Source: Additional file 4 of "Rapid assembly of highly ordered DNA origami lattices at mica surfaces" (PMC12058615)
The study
The authors inject DNA origami triangles (Rothemund type, folded from M13 scaffold and staple strands) at different concentrations into a liquid cell over a mica surface and film the surface by high-speed atomic force microscopy. No cells or organisms are involved.

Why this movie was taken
It is the 8 nM sample in a concentration series (other samples: 4 to 12 nM). Buffer: 1 × TAE, 10 mM CaCl2, 75 mM NaCl. Single panel, 1 × 1 µm field, no fluorescent marker; the colour scale presumably shows height, brighter being higher. The printed clock runs from 0 to 1142 s; 0 s is about 10 s after manual injection. Imaging was at 1 frame per second for about the first 10 min, then 0.5 frames per second at higher pixel resolution. Scale bar 200 nm.

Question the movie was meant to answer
At this concentration, how do the coverage of the surface and the arrangement of the triangles on it behave over time?

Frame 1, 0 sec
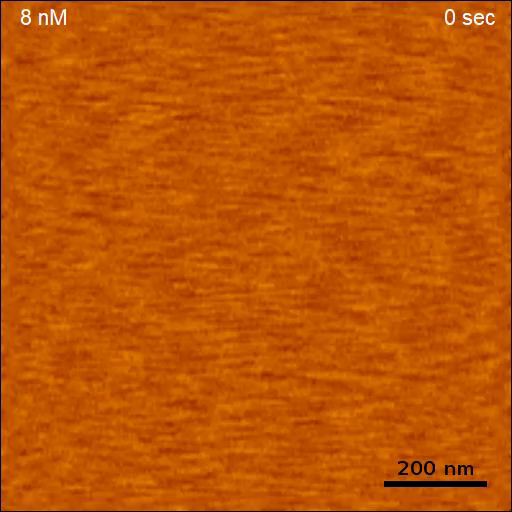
The system is a population of DNA origami triangles meeting a mica surface. Each triangle is an M13 strand folded by staples into three trapezoid arms around a central hole, in this design roughly 120-130 nm along an edge and about 2 nm thick. DNA and mica are both negatively charged, so adsorption depends on cations: Ca²⁺ bridges phosphates to the mica, while Na⁺ competes for the same sites and weakens the bridges. In other origami studies, this balance lets adsorbed structures slide, rotate and sometimes detach, so that they can pack into ordered layers instead of sticking where they land. The experiment asks how fast 8 nM triangles fill the surface, and whether crowding leads to order or to a jammed arrangement. From the size of one triangle, I estimate that about 140 would tile this field completely.

At clock 0, about 10 s after injection, the mica carries no recognisable triangles: the height is nearly uniform, with only faint streaks along the scan lines and no outlines or central holes. The surface is probably still almost bare, with triangles only beginning to arrive by diffusion and mixing. A few weakly held triangles moving faster than the scan could also go unresolved, so this frame cannot prove zero adsorption.

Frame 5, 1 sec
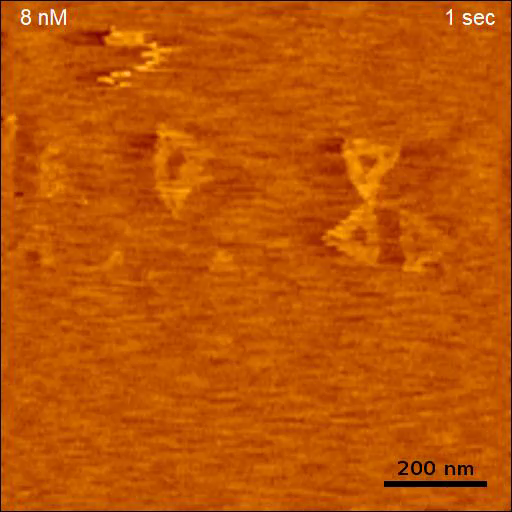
Triangles are now reaching the mica and binding flat: the first recognisable origami appear, each about 110-120 nm across with its central hole open, so they are folded and lying face down or face up rather than on edge. At 8 nM there are only about five triangles per cubic micrometre, so by my estimate diffusion from the nearby solution could deliver several to this field per second.

Binding strength seems to vary. Two triangles meeting corner to corner are sharply outlined and held steady while scanned, although one contact cannot show attraction. A stretched triangle to their left and a jagged trace near the top probably moved or were only partly attached as the tip passed, as expected for weak Ca²⁺ bridges challenged by Na⁺.

Several fragments end near the same scan line, with nothing below. Arrivals during the scan or a change in tip tracking could explain this, so the empty half, like the blank first frame, is weak evidence for bare mica.

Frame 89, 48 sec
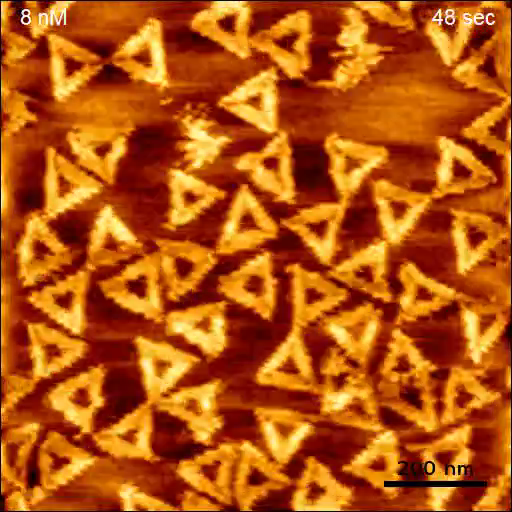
Adsorption has populated the mica quickly but has not yet ordered it. Most of the early triangles appear in a burst: about 25-27 are bound by 3 s and 30-35 by 10 s, close to what diffusion could deliver in the time since injection, so many may already have been at the surface when the tip first tracked it. Net gain then slowed, reaching only about 50 by 48 s, around a third of full tiling. Probably the solution next to the mica was depleted and bound triangles blocked landing sites, since gaps narrower than a triangle cannot accept one; some detachment may also contribute. The top quarter of the field stays almost bare until about 13 s and fills last, with ragged traces before whole triangles.

The layer stays mobile. Most triangles change position or orientation within seconds, and ragged traces mark some moving under the tip, so the Ca²⁺ bridges allow sliding and rotation, perhaps helped by tip pushing. A corner-to-corner pair at upper left persists from about 15 s, so some are held longer. Neighbours meet at corners or edges, but orientations are mixed, with no lattice. Brighter fragments in the lower-right cluster may be overlapping or damaged triangles.

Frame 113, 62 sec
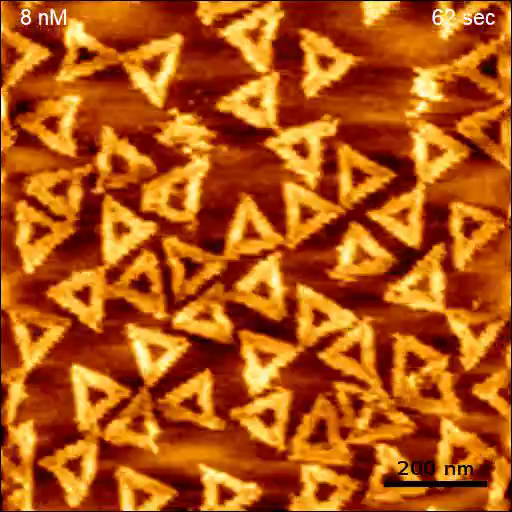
The layer rearranges faster than it fills: roughly 50-55 triangles are bound, little more than at 48 s, so net adsorption is slow, while most triangles shift or turn between scans. Because mica remains between them but few gaps would admit a whole triangle, sliding and rotation are probably what could open new landing sites.

Contacts differ in lifetime. In the centre, two triangles lie edge to edge at about 58-60 s but are separated by a clear gap at 62 s, so this side-by-side packing is reversible, as expected for mutually repelling DNA held only weakly to mica. The upper-left pair still meets at its corners although the right-hand triangle has turned, as if pivoting there; corner attraction, perhaps base stacking, is possible but unproven. A similar corner junction at lower left now involves four triangles.

Ragged traces in the sparse upper region suggest weakly attached or fast-moving triangles, so counts there may be low. No lattice has formed, and the overlapping lower-right cluster persists.

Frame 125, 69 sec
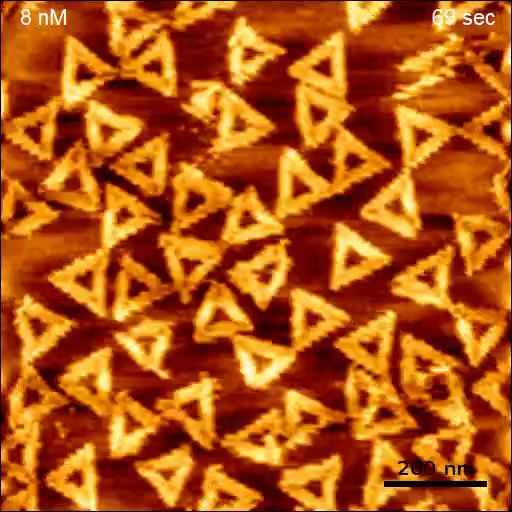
The layer keeps exchanging neighbours while gaining few triangles: I estimate about 55 now, a rise barely beyond counting error. Left of centre, triangles turn and shift between successive scans, so none is yet caged by its neighbours.

One gap near the upper centre does gain a well-resolved triangle. Only a ragged trace lay there at 62-63 s; by 65 s an outlined triangle with an open hole had appeared beside it, and it stays to 69 s. Either a new arrival bound, or a weakly held one gained enough Ca²⁺ bridges to stay put. The ragged trace at upper right remains unresolved but local, suggesting partial attachment.

Corner contacts vary in lifetime. The four-triangle junction at lower left breaks up, weakening the idea of strong corner stacking, while two corner pairs at right persist and the upper-left pair is joined by a third triangle. Two triangles right of centre appear to overlap at 65-67 s, then separate, so this crowding can relax.

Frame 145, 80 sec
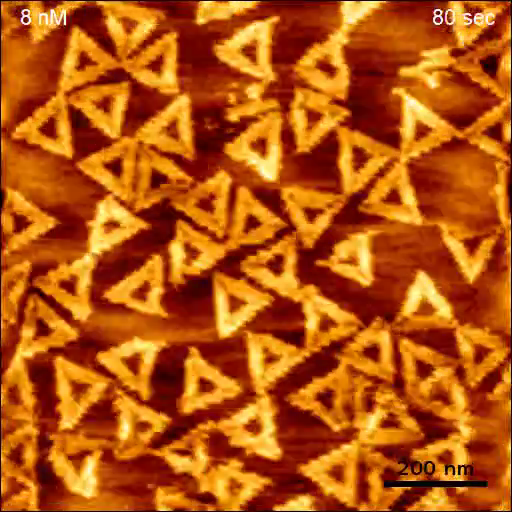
The layer is still trading motion for local packing rather than filling: I count roughly 55-60 triangles, no gain beyond error since 69 s. In the upper left, the triangle that joined the corner pair settles into the notch between them by about 74 s, and all three corners still meet at 80 s. Two pairs nearby lie edge to edge, pointing opposite ways. Such motifs could seed a lattice, but they are small, and elsewhere one edge-to-edge pair below the centre parts within about a second as one partner moves away and turns.

I earlier called orientations mixed; many triangles now have one edge roughly perpendicular to the scan lines, pointing either way along them. Neighbour packing, the mica lattice or pushing by the tip could each cause this.

The right-hand corner junctions persist, though one partner has turned, again resembling a pivot. The overlapping lower-right cluster and the ragged traces remain, so neither overlaps nor weak attachments have fully resolved.

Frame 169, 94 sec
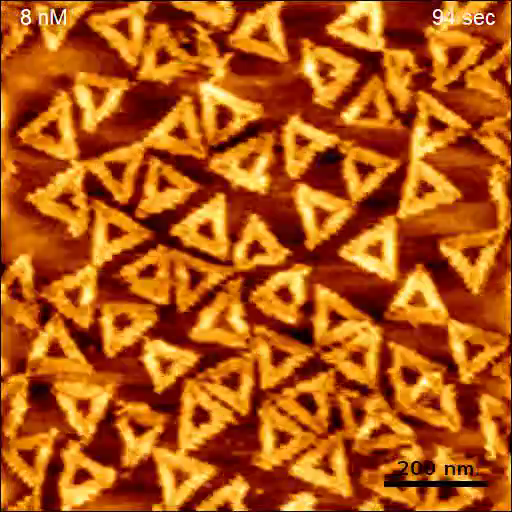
The triangles keep forming and losing small packed groups, while the layer fills only slowly: I count roughly 60-65, perhaps a few more than at 80 s. The upper-left three-corner motif, which I suggested could seed a lattice, does not grow. It holds to about 85 s, loosens to a two-triangle bow-tie by 92 s and has dispersed by 94 s.

Left of centre, triangles pack edge to edge in a fan around shared corners by 92 s, but by 94 s one member has separated. Below the centre, two separate triangles come together edge to edge over the same two seconds. Local order thus appears reversible, probably because weak Ca²⁺ bridges still permit sliding and neighbours leave enough free mica for escape; tip pushing may help.

At right, the lower partner turns from pointing left to right by 85 s while remaining close to the junction, which supports pivoting but does not prove corner attraction. The lower-right overlap persists, so not every contact relaxes this quickly.

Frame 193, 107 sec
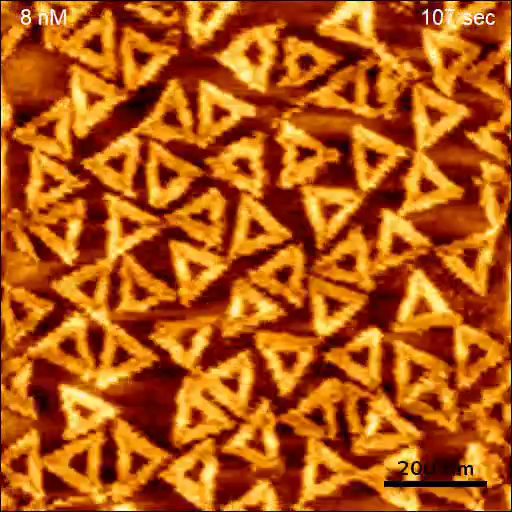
The layer remains fluid even as triangles crowd together: I count roughly 65-70, no gain beyond error since 94 s. In the centre, two facing triangles close edge to edge by 95 s, touch mainly at a corner at 99 s, crowd until they seem to overlap at 100 s, and have separated by 102 s. They approach again at 105 s and leave a clear gap at 107 s. The right-hand partner looks truncated, then misshapen, before regaining a full outline, so motion or overlap during the scan explains this better than damage.

Oppositely pointing pairs recur, with parallel edges and a narrow gap. One at lower left lasts from about 100 s; another below it is clear only at 107 s. This packing saves area, while the gaps fit electrostatic repulsion better than bonding. Rows remain short.

At upper left, ragged traces are replaced by two outlined triangles from about 100 s, either newly arrived or more firmly bound. The right-hand corner pair and lower-right overlap persist.

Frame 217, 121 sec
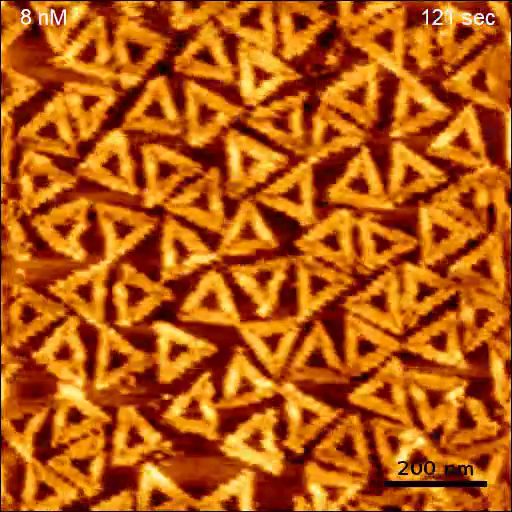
Filling picks up again, while the layer starts to slow locally: I count roughly 70-75 triangles, and the area standing above bare mica rises from about 47% at 107 s to 54%, several times faster than over the previous 25 s. The clearest gain is at upper right, where ragged traces have given way by 119-121 s to several outlined triangles, either newly bound or held by more Ca²⁺ bridges.

Mobility is now uneven. At left, an oppositely pointing pair keeps its place, apart from a brief distortion at 117 s, and the lower-left pair just below it also survives to 121 s. Neighbours are therefore probably beginning to cage some pairs, unlike at 69 s. In the centre, triangles still slide and turn. Two meet corner to corner by 114 s and remain joined to 121 s, while another triangle occupies bare mica beside them by 119 s and extends an alternating row. Whether it landed or slid in is unclear, but the rearrangement left a gap large enough to fill.

Order remains local and reversible: the long-lived right-hand corner junction is gone by 121 s. The lower-right overlap persists.

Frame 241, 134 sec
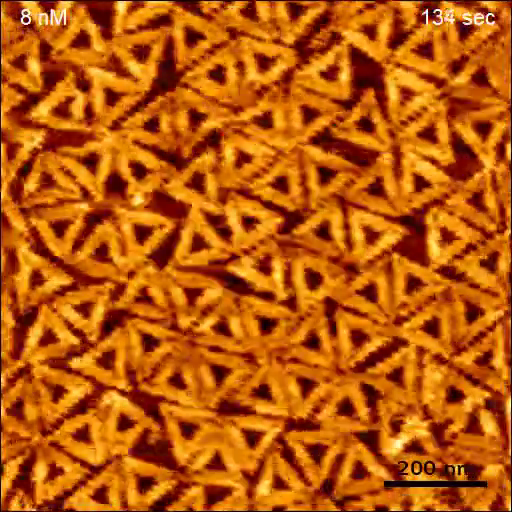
Filling continues to gain pace: I count roughly 90-95 triangles, up from 70-75, or about two-thirds of full tiling, and the area above bare mica rises from about 54% to 63%. Much of the gain at lower left comes between 129 and 132 s, when open mica there gives way to close-packed triangles. Sustained arrivals from solution, with rearrangements consolidating scattered free space into usable sites, could explain this; triangles sliding in from outside the field could also contribute. The persistent lower-right cluster argues against a large shift of field.

My inference that caging had begun at left was premature. The lower-left pair parts at about 124 s, exposing mica between its members. The pair above it closes up until it seems to overlap at 126-129 s, then is lost in the rearrangement by 132 s. Right of centre, pairs are more durable: two survive with small shifts, though one is briefly disturbed at 126-127 s.

Oppositely pointing neighbours now form longer alternating rows, but rows differ in direction and voids remain, so order is local. Blurred boundaries at lower centre suggest continued motion or overlap.

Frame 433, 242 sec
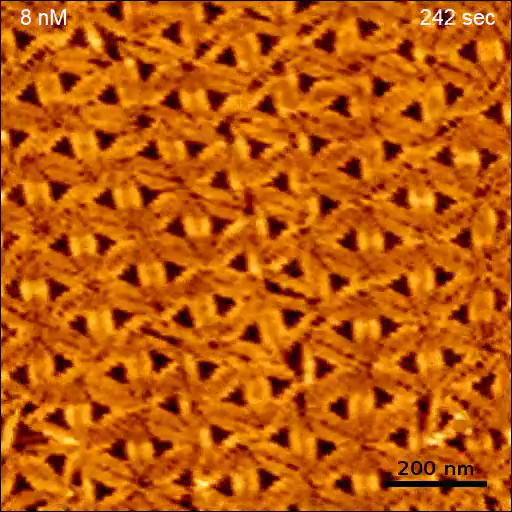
The layer crosses from reversible clusters to a near-complete, partly ordered monolayer. The area above bare mica climbs from about 63% to 75% and levels off by roughly 190 s; the rest is mostly central holes and slits. Triangle-sized voids linger at left, upper centre and lower left of centre to 169-184 s, and most are gone by 193-206 s, leaving roughly 110-120 triangles at 242 s. Mutual repulsion keeps neighbours slightly apart, so my tiling estimate of 140 was probably too high a practical ceiling.

Oppositely pointing pairs, facing edge to edge, now repeat at regular spacing in similarly oriented rows on both sides, extending the short rows of 134 s. Further arrivals probably raised the packing pressure while weak Ca²⁺ bridges still allowed sliding, so the triangles shared out free space and settled into this efficient arrangement. Their hole spacing fits side-by-side packing without overlap.

From 206 to 242 s most pairs keep their neighbours, suggesting real caging, but single sites still fail: openings, one beside raised fragments in the centre at 218 s and another near the top right at 231-238 s, close again within about 10 s. Misaligned triangles through the centre, a disordered patch at lower left and the shrunken lower-right cluster remain as defects.

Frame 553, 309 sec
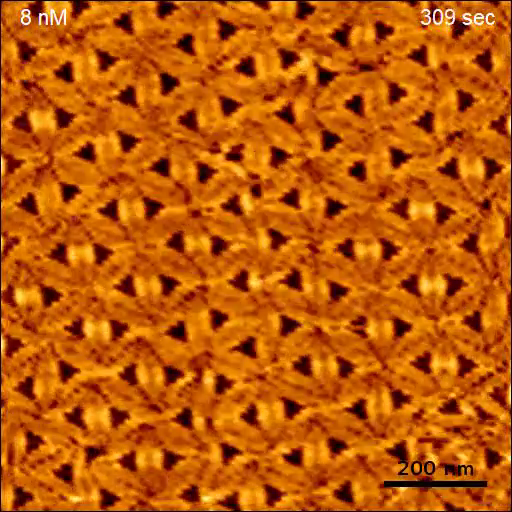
The nearly full layer is now annealing rather than filling: I count roughly 105-115 triangles at both ends, but they pack more regularly. Dark slits between misfit triangles in the centre mostly close after about 263 s. A wide opening right of lower centre lasts from about 255 to 280 s and by 287 s a regular facing pair occupies its place, so a vacancy survived some 25 s before the layer closed it. The disordered patch at lower left loses its height irregularities by 275 s, leaving outlined triangles.

In the upper left, a triangle with a narrowed, partly hidden hole sits wedged between pairs until about 275 s. It is no longer distinct by 287 s, when a tilted facing pair is clear just above. It either desorbed or turned into a proper site; weak Ca²⁺ bridges allow both, so defects can heal even while neighbours cage one another.

Most established pairs survive with small shifts, strengthening the caging reading. The lattice is still imperfect: rows meet with offsets through the centre, the lower-right cluster persists, and at 309 s misshapen holes reappear above the centre, perhaps from overlap or an attempted insertion.

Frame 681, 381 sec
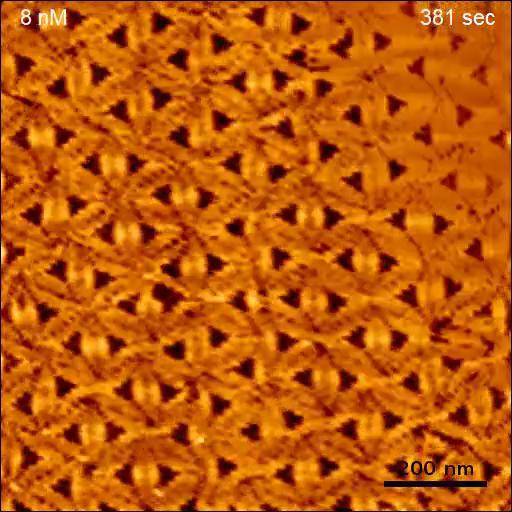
The layer is now mostly caged, holding its filling and pattern with only local repairs and setbacks. I count roughly 105-115 triangles throughout, so any arrivals and losses nearly balance. The misshapen site above the centre has become a clean facing pair by 321 s and survives to 381 s, favouring a transient overlap or failed insertion over lasting damage. At upper left, a site opens wide at about 371-376 s and is a regular pair again by 381 s, so a triangle probably detached or was displaced and was replaced within seconds.

Pairs tilt and straighten but keep the same neighbours while the whole array shifts together by about 30 nm, probably stage drift. Weak Ca²⁺ bridges seem to allow wobbling within cages, but rarely exchange.

The misalignment through the centre barely heals: several triangles there still lack facing partners and neighbouring rows stay offset. Correcting this would probably require many neighbours to shift together, with little free mica available. New defects appear late: left of centre, one pair has an enlarged, distorted hole at 381 s, and triangles near the right edge become ragged. The faded upper right is probably poor tip tracking, since holes remain at their lattice sites.

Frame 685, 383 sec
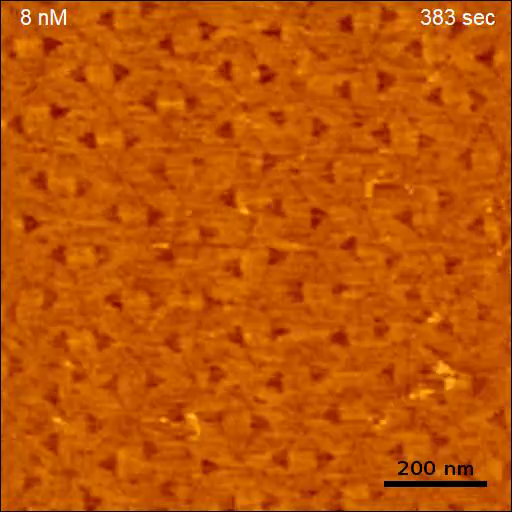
The monolayer probably stays intact between these two scans, and the change is mostly in how well the tip follows it. Hole contrast falls across the whole field at once, whereas triangles leaving by breaking Ca²⁺ bridges should expose deep patches of bare mica, and none opens. This supports my reading of the earlier upper-right fading as poor tracking.

The order survives. Oppositely pointing pairs keep the same hole spacing and row direction, but the whole pattern is displaced by about 175 nm along the slow-scan direction, more than one triangle edge. So large and coordinated a step within about 2 s must be a scan or stage offset, perhaps made while the tip was readjusted, rather than caged triangles sliding.

Elsewhere many holes look narrowed or missing, so I cannot count triangles reliably or tell empty sites from unresolved ones. The raised fragments at lower right are probably the long-lived overlapping cluster, carried with the field, rather than new material; smaller raised spots elsewhere could be partly lifted triangles or debris. Harder tip contact might also have disturbed some triangles.

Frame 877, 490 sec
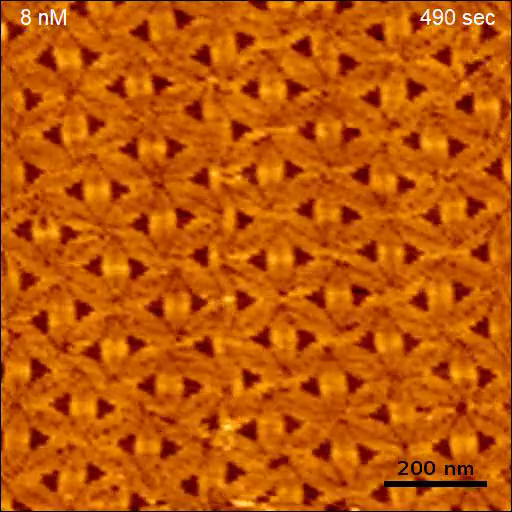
The full layer has sharpened into a long-range lattice, and triangles now mostly defend their sites rather than exchange them. Clear holes return by 401 s with the count still roughly 105-115, so the 383 s loss of contrast was mainly poor tip tracking, not desorption. Facing pairs repeat on both sides of the field with few broken partners.

Healing continues locally. The long-lived lower-right overlap shrinks to a single pair with raised fragments over one partner by about 436 s; the fragments flare up again at 479-483 s and leave only a distorted hole at 490 s. The surplus material was probably desorbing, being swept off by the tip, or being worked into the lattice. Triangle-sized openings come and go: one at upper right at 401 s is closed by 413 s, one at left lasts from about 445 to 466 s before a regular pair replaces it by 475 s, and others open on the right at 475-486 s and are gone by 490 s. Weak Ca²⁺ bridges thus still allow correction, within seconds to tens of seconds.

The central misalignment, however, has condensed into a narrow zigzag column of unpaired triangles, probably a boundary between two offset domains. It persists to 490 s, as does a raised defect at lower centre. In a related lattice of DNA origami triangles, healing such line defects needed many neighbours to rearrange together [PMC9853508].

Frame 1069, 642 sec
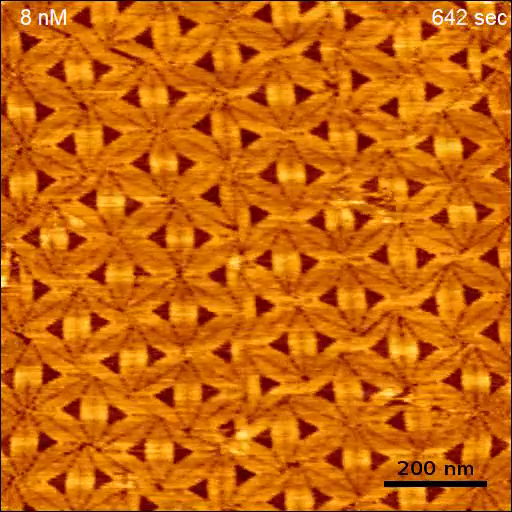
The monolayer now maintains itself: roughly 105-115 triangles keep the same neighbours, while isolated sites fail and recover. Near the upper right, an opening deeper and wider than a central hole appears by 515 s, closes by 534 s, recurs nearby at 546-559 s and again at 593-606 s; another at the lower edge at 604 s is gone by 614 s, and one right of lower centre at 634 s by 642 s. Triangles probably detached or were displaced, and they or others from solution refilled the sites, helped by weak Ca²⁺ bridges. Repeated tip contact could drive some of this, since raised fragments and streaks persist beside pairs right of centre.

The zigzag boundary persists but begins to relax from its upper end. Two of its oppositely pointing triangles slide until their offset falls from about 83 nm to 46 nm, mostly within the first 15 s, and then creeps to 37 nm by 642 s, while the lower part changes less. Contrary to my earlier suggestion, correction may proceed pair by pair.

Six triangles meet corner to corner in star-like junctions, clearer now mainly through higher pixel resolution. The lower-centre defect remains.

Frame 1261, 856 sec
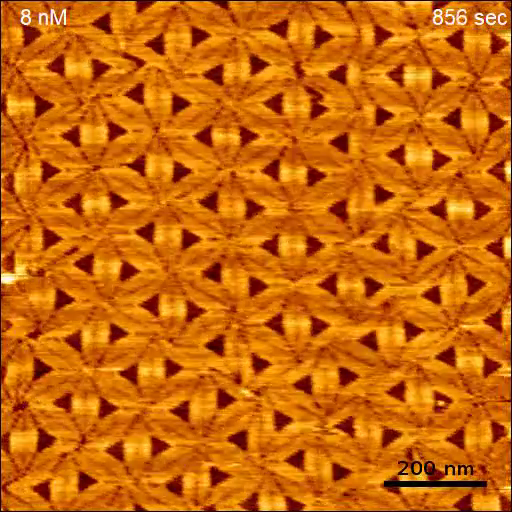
The full monolayer keeps turning over at single sites and shifting its misfit from place to place, without net filling (still roughly 105-115 triangles). The central zigzag relaxes further: its upper triangles now form nearly level facing pairs, while the worst offsets, in the lower part, fall from about 60 nm to 35 nm. This supports correction pair by pair, probably by small slides on weak Ca²⁺ bridges, and weakens my earlier idea that removing the boundary needs many simultaneous moves.

A wide opening at lower right at 678 s is refilled by 696 s, another in the same half at 780 s closes within about 6 s, one at left lasts from about 788 to 816 s, and a deeper one at upper right at 786 s, flanked by raised fragments, is mostly closed by 820 s, leaving one notched hole. Order at upper right is lost before that last opening: pairs nearly level at 712 s become offset between about 724 and 746 s, many by more than 30 nm, with raised fragments beside them, and a strongly offset column persists there to 856 s. Local loss or displacement, perhaps tip-assisted, may therefore create disorder as well as heal it. The raised material right of centre is gone by 786 s, and the lower-centre defect shrinks.

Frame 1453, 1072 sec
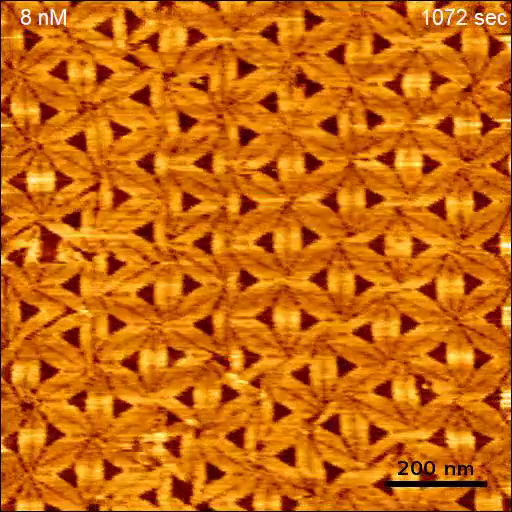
The monolayer stays full (still roughly 105-115 triangles), but its order now shifts and partly declines. At about 898 s a triangle-sized opening flanked by raised fragments appears near the top, left of centre, and lasts to about 915 s. Just below it, pairs that were nearly level begin to slide out of register by 900-905 s, and the stagger then spreads down the columns, reaching the middle by about 920 s and well below it by 930 s. At 1072 s two neighbouring columns there are staggered, many partners offset by 50-75 nm, roughly half a repeat. The lost triangle probably gave its neighbours room to slide, one after another, so the zigzag relaxation I described was reversible, not steady annealing. On the right, the column strongly offset at 856 s has become mostly facing pairs, so misfit seems redistributed rather than eliminated.

Single-site turnover continues: an opening with raised material right of centre at 956-976 s is closed by 1000 s, and fragments beside an opening at upper right at 1034-1063 s are gone by 1072 s. New raised fragments and openings at left and lower centre mark local loss or displacement. Weak Ca²⁺ bridges probably permit this sliding and exchange, but repeated tip contact may drive some of the disorder.

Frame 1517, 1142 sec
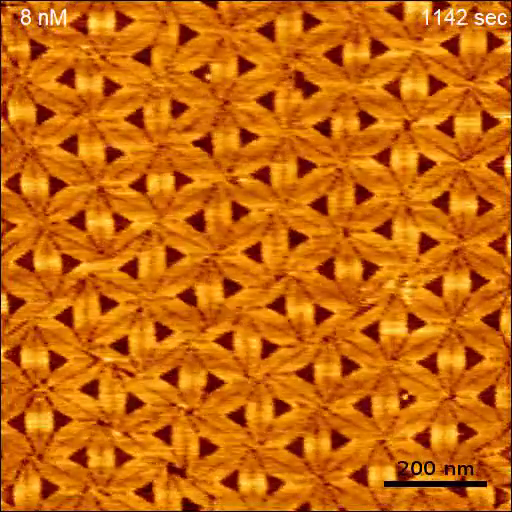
The monolayer abruptly heals its main boundary: the staggered columns left of centre become facing pairs along most of their length, with the count still roughly 105-115. My "declining order" reading was premature, because the stagger seen at 1072 s was not the layer's final state.

Healing is sudden and passes through loss and disorder. The openings at left close by about 1084 s, yet the stagger survives to 1108 s, when raised fragments appear at its top. At 1112 s several triangle-sized openings with streaky raised fragments appear together in the left-centre, the largest cluster of losses since the layer filled. Crowded, tilted triangles occupy the area by 1116-1118 s, openings reappear lower down at 1126-1132 s, and regular pairs replace most of them by 1136 s and the rest by 1142 s. Only about 2 of 21 pairs in that half are then offset by more than 30 nm, against 11 of 23 just before. This resembles a repair front moving down the boundary. Triangles probably detached or were displaced, giving neighbours room to slide on weak Ca²⁺ bridges; tip contact may have triggered it. So many shifts in about 30 s revive my earlier idea of cooperative rearrangement, as reported for line defects in similar lattices [PMC9853508].

Some pairs remain offset by up to about 45 nm, and a notched hole and narrow gaps persist, so the order is long-range but imperfect.

